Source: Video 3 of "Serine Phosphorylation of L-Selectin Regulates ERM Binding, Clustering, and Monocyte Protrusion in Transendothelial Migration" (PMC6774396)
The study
The authors express normal or mutant human L-selectin, tagged with GFP, in the human monocyte-like line THP-1, perfuse the cells over human endothelial (HUVEC) monolayers activated overnight with TNF-α, and test how two serines in the L-selectin tail affect the cells' behaviour during transendothelial migration (TEM).

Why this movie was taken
It is one of three example movies for the flow assay in which protrusions of THP-1 cells are scored. Two panels carry the same clock: left, a green channel, presumably L-selectin-GFP in THP-1 cells; right, a greyscale transmitted-light view, presumably of the same field with the HUVEC monolayer. Which L-selectin form is expressed is not stated. Flow is 1.5 dyn/cm². The clock reads 00:00:59.317 in the first usable frame and 00:01:29.116 in the last; the methods instead give one still every 10 s with a 10× objective, so the true timing is unsure. The scale bar length is not stated.

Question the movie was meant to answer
Does a THP-1 cell on the endothelium form protrusions during TEM and, if so, how many, where and when?

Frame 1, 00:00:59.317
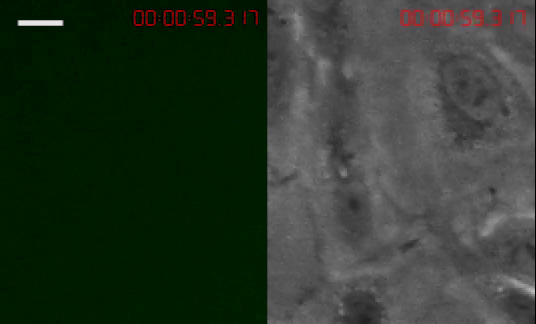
The endothelium is waiting for a monocyte: HUVECs form a thin, spread sheet, and no THP-1 cell carrying L-selectin-GFP can be recognised on it yet, because the GFP channel holds only background. One endothelial cell shows its oval nucleus with dark nucleoli and a granular perinuclear zone, while thin bright ridges probably mark cell margins. The thicker, bright-edged bodies at one side are probably raised endothelial cells; an unlabelled leukocyte is less likely but not excluded.

From other work, overnight TNF-α makes such cells display E-selectin, VCAM-1 and ICAM-1 and present chemokines. Monocytes carried by flow are slowed by selectin bonds, then chemokine signalling activates their integrins, which hold them against shear while actin polymerisation pushes out protrusions that probe for a way through. L-selectin, best known for tethering, also acts during TEM: its short tail binds calmodulin and ERM proteins, linking it to cortical actin, and its two serines can be phosphorylated, which may tune those links and ectodomain shedding.

The experiment asks whether an arriving cell, under 1.5 dyn/cm², extends protrusions during TEM, and how many, where and when. This frame gives the baseline: an apparently continuous monolayer with no GFP-positive cell attached.

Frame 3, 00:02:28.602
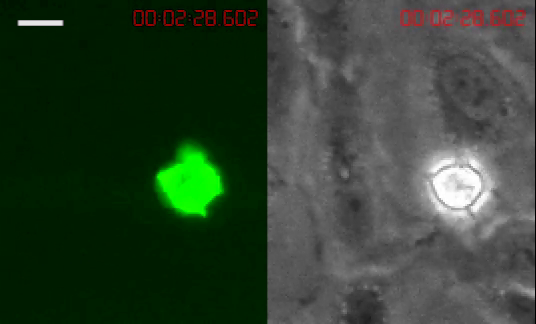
A THP-1 cell has come out of the flow and settled on the endothelium, between the nucleated HUVEC and the raised bodies. It arrived within the last minute by the clock, so its capture went unseen. Its L-selectin-GFP signal coincides with a rounded, strongly refractile body with a bright halo, which suggests that most of the cell still stands above the monolayer and has not transmigrated.

The cell is already not smoothly round. It bears a short pointed projection toward the raised bodies, matched by a thin dark line in transmitted light, another pointed corner, and a blunt, blurred lobe toward the nucleated HUVEC, probably out of the focal plane. These may be early actin-driven protrusions gripping or probing the endothelium after integrin activation, but tethers or a bleb could look similar, and one frame cannot show that they lie beneath it. Saturated GFP hides any L-selectin clustering. The flat-looking, GFP-negative raised bodies contrast with this cell, supporting their endothelial identity.

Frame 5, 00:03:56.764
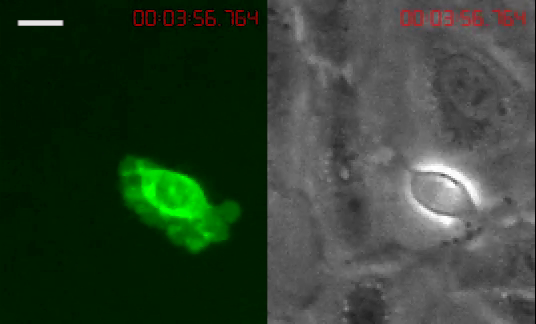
The THP-1 cell has anchored and is spreading, which could be flattening on the endothelium or the start of TEM. It has turned from a rounded sphere into a spindle and pushed out broad, thin protrusions. Within about 30 s by the clock, L-selectin-GFP filled a smooth fan on the side away from the raised bodies, while a knobbed stalk formed roughly opposite. The fan then gave way to irregular lobes along the flank away from the nucleated HUVEC and around the end facing the raised bodies, including one rounded lobe.

These sheets are dim in GFP and have little contrast in transmitted light, as expected for thin lamellae, probably driven by actin. Small dark specks have appeared where the end lobes lie, beside a bright endothelial margin that was there before landing. They could be contact points or a disturbed margin. Whether the sheets lie on or beneath the endothelium is open. The body has lost much of its refractility but keeps a bright rim, so it has flattened or partly sunk. GFP surrounds a dimmer centre, probably the nucleus. The dimming fits thinning and does not show shedding, because a tail-linked GFP would stay with the cell.

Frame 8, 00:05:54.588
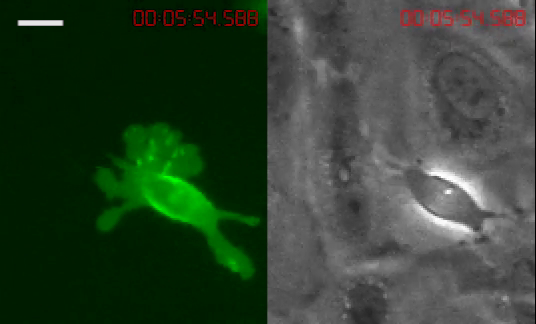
The THP-1 cell is pushing protrusions from both ends at once, with no single front, while its body stays almost in place. As the flank sheets facing away from the nucleated HUVEC withdrew, the end farther from the raised bodies grew a fan of about three lobes that wraps toward the nucleated HUVEC, plus two smaller protrusions. At the opposite end, the rounded lobe stretched and thinned into a narrow process, while the neighbouring sheet became a long, broad-tipped arm.

These two neighbours look different in transmitted light. By 00:05:25 they are about equally bright in L-selectin-GFP, yet the process is a dark line while the broad arm loses its contrast beyond the dark specks at the endothelial margin. That favours the outer arm lying beneath the endothelium and the process above it, without proving either. The fan's poor contrast alone does not decide its level. The body's interior has turned grey, yet its flanks keep a bright halo, so TEM still looks incomplete.

L-selectin-GFP now shows spots and streaks, mainly between the fan's lobes and at the broad arm's tip. These could be receptor clusters, but folded membrane would look the same. Faint GFP at the field's edge may be another THP-1 cell.

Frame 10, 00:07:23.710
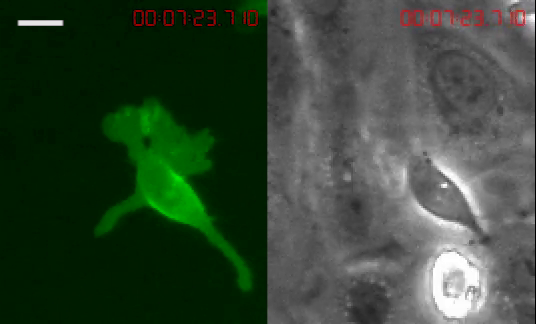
The THP-1 cell is consolidating: it has gone from many short protrusions to about three large ones, while its body swings slightly without travelling. The fan spread further toward the nucleated HUVEC, gaining a rounded side lobe and a ragged edge. At the opposite end, the narrow process shrank to a thread and vanished, while the broad arm lengthened into a slim stalk with a bulbous tip. Of the two smaller protrusions, one persists as a longer arm. Competition for actin and adhesion could produce this selection.

In transmitted light the body now tapers to a nearly stationary dark point, beyond which the stalk is visible only by L-selectin-GFP. The stalk is equally wide and equally bright in GFP on either side of this point, so thinning does not easily explain the lost contrast. The point also sits at the end of an endothelial margin visible before landing, so it is plausibly where the cell passes beneath the endothelium, perhaps at a junction. The body's interior is almost as grey as the HUVECs, but flank halos persist, so TEM still looks incomplete. Most GFP spots have faded, suggesting transient clusters or folds.

A rounded, refractile cell has appeared beside the stalk, probably a newly captured THP-1 cell. It lacks detectable GFP, through low expression or arrival between exposures.

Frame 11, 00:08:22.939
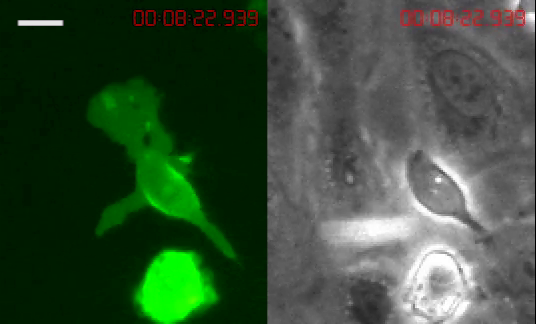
The THP-1 cell is becoming polarised: it extends one dominant lobe and withdraws competing protrusions, while its body moves little. The ragged part of the fan toward the nucleated HUVEC has collapsed to a small stub, bright with L-selectin-GFP, probably because retracting membrane folds there. The rest has advanced as a broad, rounded lobe on a narrower neck. Opposite, the stalk has shortened, lost its bulb and tapered to a faint thread, suggesting a retraction fibre still anchored at its tip. The third arm has widened.

The hole at the lobe's base persists, perhaps where the sheet skirts an endothelial attachment. Much of the lobe now matches a smooth, halo-free dark patch in transmitted light, wider and deeper than the faint band that lay there in the bare endothelium. That is what a sheet beneath the endothelium could look like, though a thin sheet on top is not excluded. The body has begun to brighten and its halo to surround it, so its bulk is not sinking.

The second cell is strongly GFP-positive, confirming a THP-1 cell; low expression is now unlikely to explain its earlier missing signal. It has shifted by about a quarter of its width and roughened its edge, but remains refractile, hence above the monolayer. The bright streak beside it is probably another cell carried past by flow.

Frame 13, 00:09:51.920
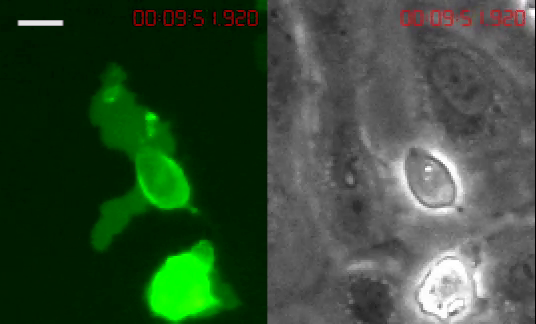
The THP-1 cell is withdrawing its trailing end and keeping two large protrusions. The stalk was largely intact midway, then retracted within a minute, leaving a small bud. The body rounded into an egg and brightened at that end, probably as actomyosin contraction pulled the contents back. The dark point on the stalk's path went with it, as expected whether it marked a crossing site or an adhesion. The persistent dark, halo-poor tip at the lobe's base is another candidate for a crossing site.

The lobe has lost area on its side toward the nucleated HUVEC but gained a small lobe at its tip, and the third arm has widened, most at its end. The stub and basal hole are gone. L-selectin-GFP is bright along the withdrawn edge, again fitting folded membrane or clustering. The body's tip at the lobe has held its place while its rear came forward, and its brightening and fuller halo show that it has not gone beneath the endothelium, so TEM remains incomplete.

The second cell has moved back part of the way it first shifted, so flow alone does not explain its motion. It now extends dim, thin lobes, one toward the place the stalk left, while still refractile above the monolayer, so it is starting to spread.

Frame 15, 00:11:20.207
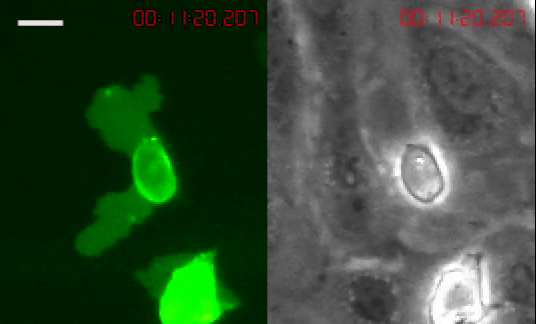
The THP-1 cell is rounding up again while it builds up a second large protrusion, so its bulk is not passing beneath the endothelium. The body's outline shrinks, but its interior brightens to almost twice the endothelium's level inside a full halo, as a taller body above the monolayer would look. The last trailing bud was absorbed first. The third arm lengthened and broadened steadily, gaining about half its area, and now rivals the lobe. The lobe kept its total area while remodelling: it lost its narrow tip and its basal flank, mostly in the last minute, and grew a new side lobe toward the nucleated HUVEC.

The body has turned and shifted slightly toward its protrusions. Its L-selectin-GFP rim has sharpened, as expected when more membrane stands upright around a rounder body. The withdrawn flank's bright spots have gone, and smaller ones sit where body meets lobe. They may have slid back with the retracting flank, which fits folded membrane or carried receptor better than newly formed clusters. The lobe still matches a dark, halo-free patch in transmitted light.

The second cell has spread a broad, thin fan and continued to shift in its reversed direction. Its centre stays highly refractile, so it has not flattened as the first cell did.

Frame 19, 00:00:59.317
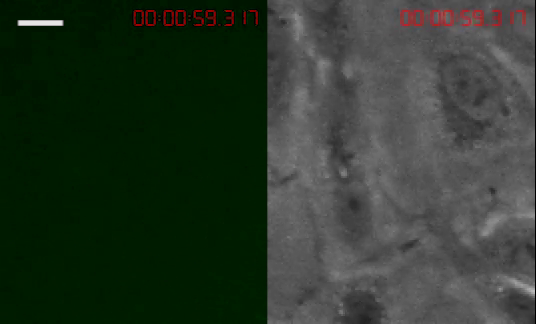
The empty endothelium is not a sign that the THP-1 cells detached or finished crossing: the clock has returned to 00:00:59.317 and the HUVECs match the opening baseline, so the recording has restarted.

Before that, up to clock 00:13:18, the first THP-1 cell kept two large protrusions but shifted its balance. The lobe toward the nucleated HUVEC lost about a third of its area and narrowed to a wedge, and its side lobe shrank to a small L-selectin-GFP-bright tip, probably folded, retracting membrane. The third arm grew by about a fifth and budded a new lobe, so growth probably moved there. GFP spots persisted on its flank, while those at the body-lobe junction faded. The body hardly moved and stayed bright within its halo, so TEM was never seen to finish.

The second cell withdrew much of its fan and pushed out rounded lobes toward the raised bodies. It stayed refractile, still probing from above.

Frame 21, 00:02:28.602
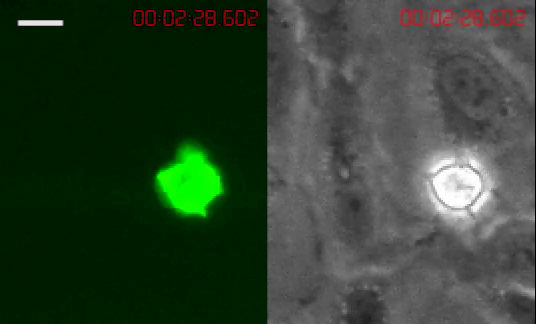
This is the same capture as before, replayed after the restart, so it must not be counted as a second arrival. The endothelium stays empty to clock 00:01:29 with no visible gap where the THP-1 cell will land. By 00:02:28 the cell is held there against flow, its L-selectin-GFP matching a rounded, strongly refractile body. Capture itself falls between exposures, so the recording cannot show whether the cell rolled or was arrested directly.

The later record makes this landing more informative. The body stayed close to this site, so firm adhesion, probably through integrins, was already in place or soon followed. A broad fan had already replaced the pointed corners and blurred lobe at 00:02:58, 30 s later, which favours early active spreading, though bleb or tether remains possible for each. The cell also landed beside a bright endothelial margin, and the stalk later lost its transmitted-light contrast at the end of that margin. The landing site may therefore have put a junction within reach, but no junction marker shows this.

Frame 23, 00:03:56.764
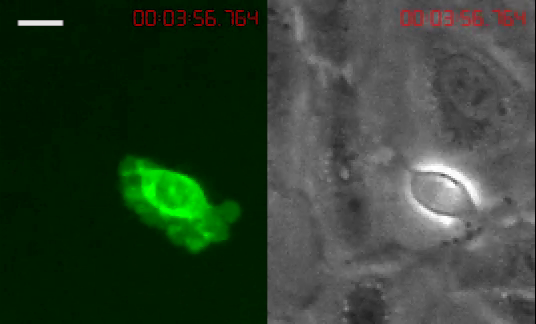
This is the replay of the THP-1 cell's first spreading, not a new response: an arrested cell becomes a flattened, multi-lobed one within about 90 s by the clock. Polarity is brief. By 00:02:58 one smooth fan faced a knobbed, L-selectin-GFP-rich stalk, roughly along the flow axis marked by the streak of a passing cell. A minute later the body is an oblique spindle edged by several dim lobes, with a rounded lobe near the stalk's former end, perhaps its remnant. Turning off the flow axis argues against passive drag alone, and probably reflects new actin-driven lobes anchored through integrins.

The small dark specks under the end lobes lie beside the end of an endothelial margin seen before landing. They could be contact points, membrane folds or a disturbed junction, and at this time they do not show that the lobes lie beneath the endothelium. Crossing remains unproven.

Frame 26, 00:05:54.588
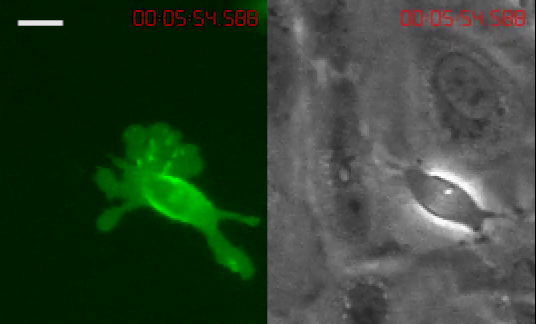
This is the replay of the THP-1 cell's switch from lobes hugging its body to long protrusions from both ends, and it suggests redistribution as well as growth. By 00:04:26 the middle of the flank sheet was already shrinking while the fan's first lobes emerged. Most extension came in the next minute, when the cell's spread area rose by about a quarter. In the last 30 s the area grew only about 5%, the fan's smaller neighbours separated into fingers, and both opposite arms narrowed, probably as actin-driven spreading gave way to local retraction and contraction. Counting the fan as one, the cell bears about five protrusions.

L-selectin-GFP streaks between the fan's lobes kept nearly the same places for 30 s, favouring folds or anchored clusters over random flicker.

The body's interior has dimmed to a grey close to the endothelium's, the stage at which the cell looks most flattened or sunken so far. Thin sheets on top could share the fan's poor contrast, but the broad arm's loss of contrast beyond the endothelial margin is harder to explain that way. The haloed body stays put, so crossing remains unproven.

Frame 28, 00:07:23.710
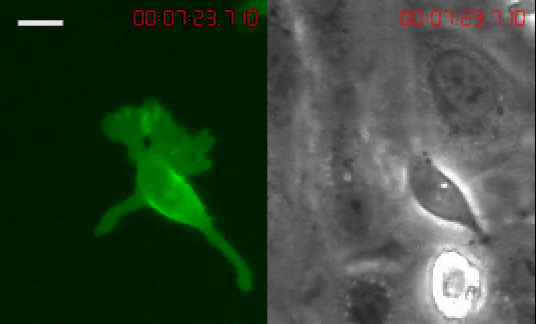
This replay shows the THP-1 cell going from about five protrusions to three: the fan, a side arm and the stalk. Most of the change comes in the first minute. The fan gains its rounded side lobe, one small protrusion is lost or merges into it, and stalk and arm reach nearly their full length. In the last 30 s the thread vanishes and the fan's edge turns ragged, probably through local retraction.

The dark point at the stalk's base was already there at 00:05:54 and barely moves while the body swings into line with it. It coincides with the end of an endothelial margin present before landing, and the stalk passes it without change in width or L-selectin-GFP. A pore at the margin through which the stalk runs would fit both, and would also act as a pivot; an adhesion on top would explain the pivot but not the lost contrast. L-selectin-GFP streaks shift position, then mostly fade, so the case for anchored clusters is weakened.

The refractile cell is the known second THP-1 arrival. As it later proves GFP-positive, it probably landed between the two channels' exposures.

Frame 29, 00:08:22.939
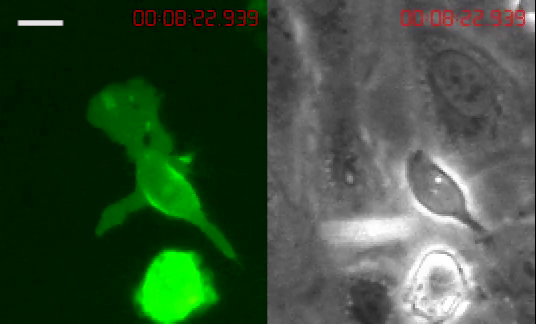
This replay shows the THP-1 cell retracting slightly more than it extends. The ragged fan edge facing the nucleated HUVEC collapses to a stub with an L-selectin-GFP-bright tip, and the stalk loses its bulb and pulls back to a taper with a thread. The surviving lobe advances strongly over the same minute and nearly makes up for these losses, so total protrusion area falls only slightly. Weak adhesion under the two losing regions, followed by local actomyosin contraction, probably explains their withdrawal, with the thread still anchored. Three large protrusions and the stub remain.

The hole at the lobe's base hardly moves while membrane around it remodels, favouring a fixed obstacle or anchored rim. The stalk's dark point also stays put on the endothelial margin. The body's interior brightens and its halo widens, so it is rising or rounding rather than sinking, and crossing remains unproven.

The second THP-1 cell has shifted by about a quarter of its width along the axis of the passing cell's streak, away from the stalk, and roughened, suggesting creep under flow before firm anchorage, though active crawling is possible.

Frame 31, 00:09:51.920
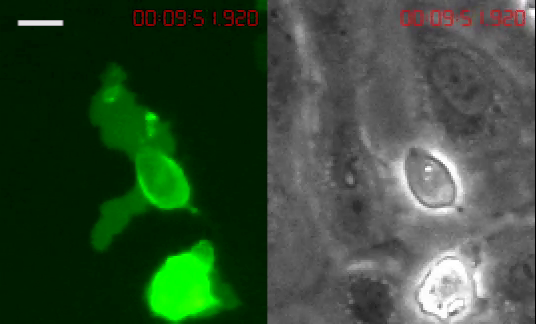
In this replay the THP-1 cell gives up its trailing anchorage without moving its front forward. The stalk holds for the first 30 s, then goes within the next minute, leaving a small bud. The body becomes egg-shaped, brighter inside at that end and haloed nearly all round, so the stalk's contents probably went back into a taller body rather than into the front. Adhesion release with actomyosin contraction would explain this. The second cell's new lobe was already close to the stalk beforehand, so contact could have triggered it, but no touch is clear.

The dark point on the endothelial margin has gone from the stalk's path; withdrawal of a protrusion from a pore, or release of an adhesion, would look the same. The hole at the lobe's base has closed, weakening the permanent-obstacle idea. L-selectin-GFP stays bright near its earlier spot as the lobe's margin withdraws to it, favouring an anchored fold or cluster.

Two large protrusions remain. The second cell spreads lobes while still refractile and moves back over more than half of its first shift. A reversal along the streak's axis is not what steady flow alone would produce, so crawling or pulling by its new lobes is more likely. Crossing remains unproven.

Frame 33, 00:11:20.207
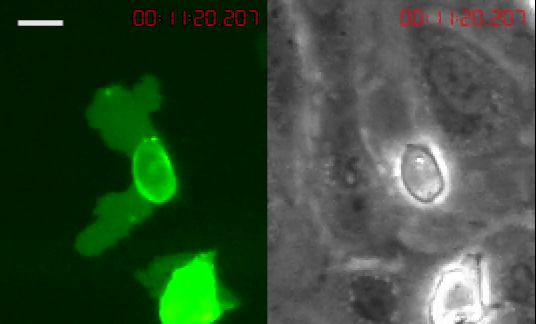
In this replay the THP-1 cell, freed from its trailing anchor, lets its body swing and round up while two thin protrusions rebalance. In the first 30 s the last bud shrinks almost into the body and the third arm is already widening. Within the next minute the arm keeps growing at much the same rate, and the lobe loses its tip and basal flank but sends a side lobe toward the nucleated HUVEC. The body's freed end turns toward the third arm, as expected if tension from that arm now goes unopposed. Anchorage by integrins and pull by actomyosin are likely but unseen.

L-selectin-GFP spots appear to move with the retracting flank to the body-lobe junction, which fits folded membrane or carried receptor better than a crossing site. The dark tip there has become blunter and the body keeps brightening inside its halo, so it stands above the endothelium and crossing remains unproven.

The second cell turns small lobes into a broad fan and moves further in its reversed direction, by about as much again, so it is probably crawling on incomplete anchorage.

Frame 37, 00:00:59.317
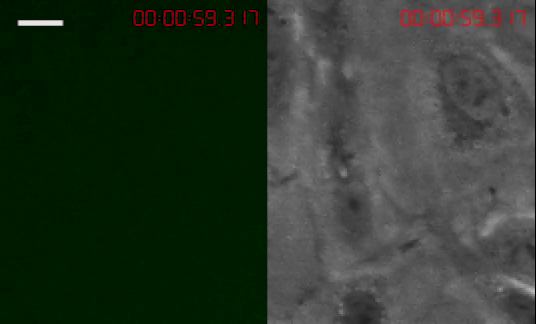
The recording has restarted again, so the bare endothelium means neither detachment nor completed TEM; up to 00:13:18 the first THP-1 cell was still attached and reshaping its two large protrusions. The lobe toward the nucleated HUVEC narrowed to a wedge, mostly by 00:12:48, while its side lobe brightened in L-selectin-GFP as it shrank, fitting membrane folding during retraction. In the last 30 s the lobe lost about another tenth of its area while the third arm, growing steadily, budded a new lobe. Loss and gain run in parallel, so shared membrane or actin is possible, but no direct transfer is seen and local actin-driven extension at the bud would suffice.

The lobe matches a dark, halo-free patch that is wider and deeper than the faint band in the bare endothelium and gets smaller as the lobe does. In other work, leukocytes in transmitted light are bright and round above endothelium and dark and spread beneath it (neutrophils, PMC10503216), which favours a subendothelial lobe; a thin sheet on top or an altered endothelial cell could also cause it. The body keeps its halo, so crossing remains unproven.

The second cell replaced much of its fan with rounded lobes toward the raised bodies, while its body stayed refractile, so its direction is not yet settled.

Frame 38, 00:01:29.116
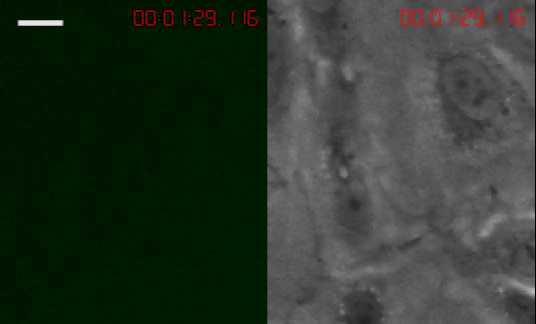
The endothelium is essentially unchanged and still awaits its first THP-1 cell in this replay: no L-selectin-GFP rises above background, and the nucleated HUVEC, the cell margins and the raised bodies keep their places. A few small dark marks in the HUVEC layer thin or fade, perhaps organelles or margins shifting slightly, but no gap opens where the cell will land. That gives no sign of a pre-formed opening, although at this resolution junctional loosening could be missed.

This empty layer helps time the response. The cell must be captured after 00:01:29, and it had a broad fan by 00:02:58, so it spread within about 90 s of landing by the clock, or less if stills were really 10 s apart. Such speed suggests rapid chemokine and integrin signalling, which is not seen directly. The later sequence, about five protrusions, then three, then two, answers the counting question, but completed TEM was never shown.

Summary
TNF-α-activated HUVECs capture flowing THP-1 cells, which then anchor and reshape. In other work, selectin bonds slow monocytes, chemokine-activated integrins hold them, and actin drives protrusion. The movie shows only the cell-shape consequences.

The monolayer was empty at 00:00:59 and 00:01:29. By 00:02:28 a rounded, refractile THP-1 cell had arrested. It had a broad fan 30 s later, flattened by 00:03:56 and by 00:05:54 extended about five protrusions. By 00:07:23 it kept three large ones: a fan, a side arm and a stalk. By 00:08:22 part of the fan had collapsed to an L-selectin-GFP-bright stub, the rest had advanced as a lobe and the stalk had shortened. The stalk retracted by 00:09:51, leaving two large protrusions: the arm then grew steadily to 00:13:18, while the lobe held its area and then shrank by about a third. The body greyed almost to the endothelium's level by 00:05:54–00:07:23, then brightened and rounded up again. It pivoted and shifted by less than its own length, consistent with repeated adhesion and release.

A second THP-1 cell, present by 00:07:23, shifted one way, then reversed as it began spreading by 00:09:51. Returns to the empty monolayer are replays.

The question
The movie answers this partly. It clearly shows that a THP-1 cell on endothelium forms multiple protrusions: about five at 00:05:54, three at 00:07:23, the same three plus a stub at 00:08:22, and two from 00:09:51. They arise from both ends and one flank, and extension begins within about 90 s of landing. Counts depend on treating the lobed fan as one protrusion.

Two signs favour some protrusions lying beneath the endothelium. The stalk loses transmitted-light contrast at a pre-existing endothelial margin without changing in width or GFP. The later lobe matches a dark, halo-free patch; in other work, leukocytes above endothelium look bright and round, those beneath dark and spread (neutrophils, PMC10503216). The body, however, keeps its halo and re-brightens after 00:07:23, so TEM was not completed and may have stalled. No vertical view settles this. Clock uncertainty limits rates.

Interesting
1. The HUVECs move too: the nucleated HUVEC and a neighbour beyond the first cell slide past each other over the recording, each by roughly a fifth of a nucleus length and partly in opposite directions, which stage drift cannot produce. The movement is fairly certain, its cause is not: spontaneous crawling, flow or pulling by monocytes would all fit. Image VE-cadherin-labelled endothelium with and without monocytes.

2. A hole at the lobe's base, flanked by L-selectin-GFP spots, holds its place from 00:06:54 to 00:08:52, then closes by 00:09:51. It could mark a temporary obstacle or a rim anchored to the endothelium. Its persistence is fairly certain, its cause is not. Confocal stacks with membrane, actin and junction markers would distinguish these and show whether L-selectin is enriched beyond membrane folding.

3. The second THP-1 cell lands beside the first cell's stalk, and later sends a lobe close to the margin where the stalk lost contrast. In other work, L-selectin–PSGL-1 bonds let adherent monocytes capture others (PMC6527602), and neutrophils reuse exit sites (PMC8437435). Confidence is low from one pair, which could be chance. Compare landing positions and junction use with random placement across many fields, then block PSGL-1 or L-selectin.

